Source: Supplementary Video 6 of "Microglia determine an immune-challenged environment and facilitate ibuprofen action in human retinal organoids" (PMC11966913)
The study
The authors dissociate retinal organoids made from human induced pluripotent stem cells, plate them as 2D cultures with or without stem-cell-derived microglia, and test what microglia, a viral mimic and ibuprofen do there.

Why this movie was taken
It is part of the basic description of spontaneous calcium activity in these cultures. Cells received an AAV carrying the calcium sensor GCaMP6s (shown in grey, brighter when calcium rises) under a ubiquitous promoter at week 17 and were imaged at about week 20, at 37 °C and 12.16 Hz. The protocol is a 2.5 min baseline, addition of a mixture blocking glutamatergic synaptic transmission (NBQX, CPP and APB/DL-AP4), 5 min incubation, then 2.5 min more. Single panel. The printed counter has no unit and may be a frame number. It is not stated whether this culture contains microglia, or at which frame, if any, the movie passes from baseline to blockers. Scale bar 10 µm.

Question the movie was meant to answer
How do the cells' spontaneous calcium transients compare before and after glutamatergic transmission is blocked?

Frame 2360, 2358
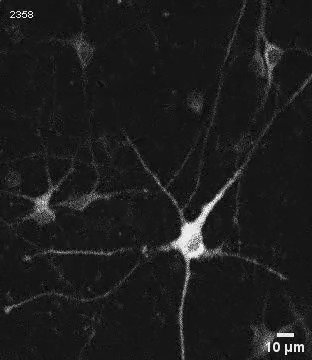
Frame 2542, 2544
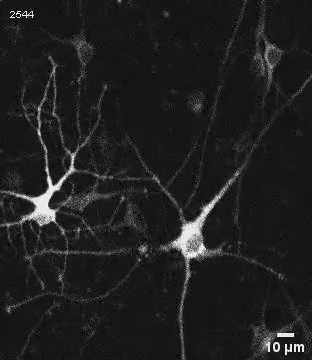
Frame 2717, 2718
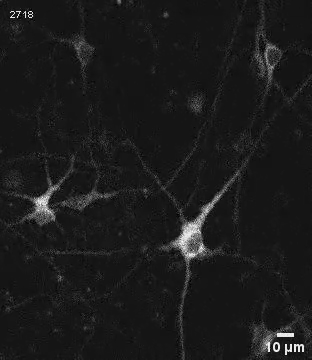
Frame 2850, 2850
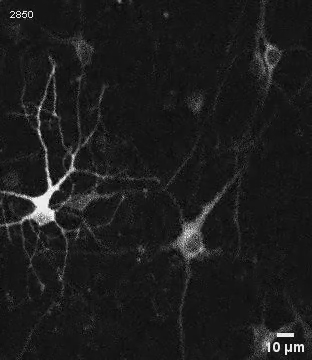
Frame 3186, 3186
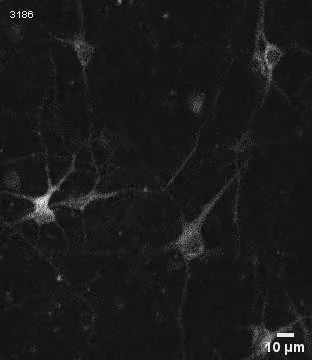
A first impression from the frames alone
A rhythmic neuron slows, fails and falls silent alone, late in the presumed blocker recording. Seen: after beating every 36-48 counts for most of the stretch from 2088 to 2442, the thin processes fill at longer gaps near 2556, 2598, 2664 and 2748, then not at all. The soma leaves saturation and falls smoothly to about a third of its former level, while the left and spindle-shaped neurons keep their signal. Intervals that lengthen over the last beats suggest that drive to an oscillator declines gradually until it stops, rather than a sudden injury. Inference: slow build-up of a hyperpolarising current (calcium-activated potassium channels, Na/K pump), loss of a persistent inward current, slow AP4 or drug action, or run-down. This stop is not an immediate effect of blockade, because the rhythm ran for about a thousand counts first.

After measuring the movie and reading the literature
A steadily pulsing retinal neuron falls silent
In one culture of human lab-grown retinal cells given glutamate blockers, one neuron that had pulsed about every four seconds gave two slower pulses and then stayed quiet for at least 46 seconds; untreated cells also pause that long, but none counted stopped for as long relative to its own rhythm, so the cause is open.

The tests that would settle the cause, a vehicle recording, washout and a patch recording, are not available, and this is one stop in one cell.

The stop itself is real. The cell's thin processes, unclipped by the display, filled about every 48 frames (4 s at 12.16 Hz) after the recording break at frames 1687-1693. The last beats came at 2557, 2605, 2665 and 2755, and none in at least 558 frames after. The soma fell from 178 at frame 2600 to 58 at 3187. Other cells and background stayed level, whereas a true focus dip in the baseline dims every cell measured.

Two parts of the first reading need trimming. The rhythm does not fade: the final somatic rise is the largest of the last eight, helped by release from saturation. The slowing rests on two intervals, 60 and 90 frames, both seen before the drugs; 2 of 20 baseline windows lengthen as steeply without a stop. The smooth fall is best read as calcium clearing once input ends, which is inference.

Is it ordinary? The evidence is mixed. In drug-free recordings 10 of 29 cells were silent for at least as long, in three of four movies, but nearly all were slow or irregular. Measured against each cell's own rhythm, the target's silence lasts 10-12 median intervals, and 0 of 29 reached nine. The fairest comparators are three fast cells in Video 4a: one stopped, decayed to its floor and restarted, with gaps of about 220 and 400 frames, and two never paused beyond about 150. So switching to silence occurs without drug, but a stop this long from a rhythm this fast and regular was not seen. I put an ordinary mode switch at 55% and a delayed drug or medium effect at 25%. Damage or depolarisation block is unlikely, since calcium fell and shape stayed intact, but neither was tested.

The paper plots only mean frequencies under blockers (Fig. 6j); Fig. 6f shows a shorter gap after a fast run in an untreated culture, and Supplementary Fig. 10 shows several cell types carry the sensor. In this cell a mean frequency would hide a faster spell followed by silence. The nearest paper opened, PMC6372601, models starburst cells whose own potassium current ends bursts, with very variable pauses. What remains new is the sequence in one human-derived cell; its mechanism is untested.

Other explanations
1. Delayed or cumulative effect of the blocker mixture or medium change on this cell, about 25%. For: no such stop in its own baseline or in 29 drug-free cells on the relative measure. Against: about 6.5 min of drug by protocol (5 min incubation plus 87 s) passed first at a higher rate; drug-free cells do stop.
2. Lost non-glutamatergic drive, or inhibition from the left neuron, about 12%. Its burst at 2839 falls near the expected next beat; its earlier onsets (2059, 2365, 2527) were not followed by pauses.
3. Injury, leak or depolarisation block, about 5%. Expected to hold calcium high or change shape; neither seen. No dye or voltage test.
4. Focus, bleaching, saturation or splice, about 1%: other cells flat.
Remaining about 2%: other.
Mechanism, cutting across these: a hyperpolarising current building up with activity (Ca-activated K, Na/K pump). For: speeding then slowing, full-size last beat. Against: only two long intervals, soma level already falling while rate rose. Untested.

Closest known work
Nearest opened: PMC6372601 (passages), a model of developing starburst amacrine cells: bursting continues in isolated cells, calcium-gated potassium current ends the active phase, interburst intervals are highly variable. Same: intrinsic retinal rhythm with quiet phases. Differs: animal model, cell type unknown here. Left as new: only the sequence in one human organoid-derived cell under blockers (faster, two longer intervals, stop).
PMC11966913 (source, opened): intermittent control traces, lower mean frequency with blockers; no single-cell stop.
PMC7198714 (passages): rodent spinal cultures keep intrinsic firing in CNQX. Differs: tissue, no delayed single-cell stop.
PMC4908144 (passages): regular and irregular slow bursting cortical neurons. Differs: mouse slice electrophysiology.
Search abstracts only, not opened: PMC3527461, Purkinje cells alternate firing and quiescence, with the pump in control; PMC9616794, pump-driven afterhyperpolarisation of about 60 s after intense firing.

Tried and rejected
Focus loss: a real dip in baseline (about 700-1110), but other cells flat at the stop. Bleaching: bottom-right cell and background flat. Saturation: soma clipped, so timing taken from thin processes. Splice: only at 1687-1693; the counter jump 3306 to 3342 comes after the stop. Gradual amplitude failure: rejected, last rise the largest of the last eight. Strong progressive slowing: two intervals only, inside baseline range. Left-neuron inhibition: no consistent timing. 'Fully ordinary': weakened by a check (0 of 29 on the relative measure). Limits of that count: its noise filter dropped two fast cells, which I added back from a check and which did not stop; it also failed on the clipped target soma, so the target's thin processes were used.

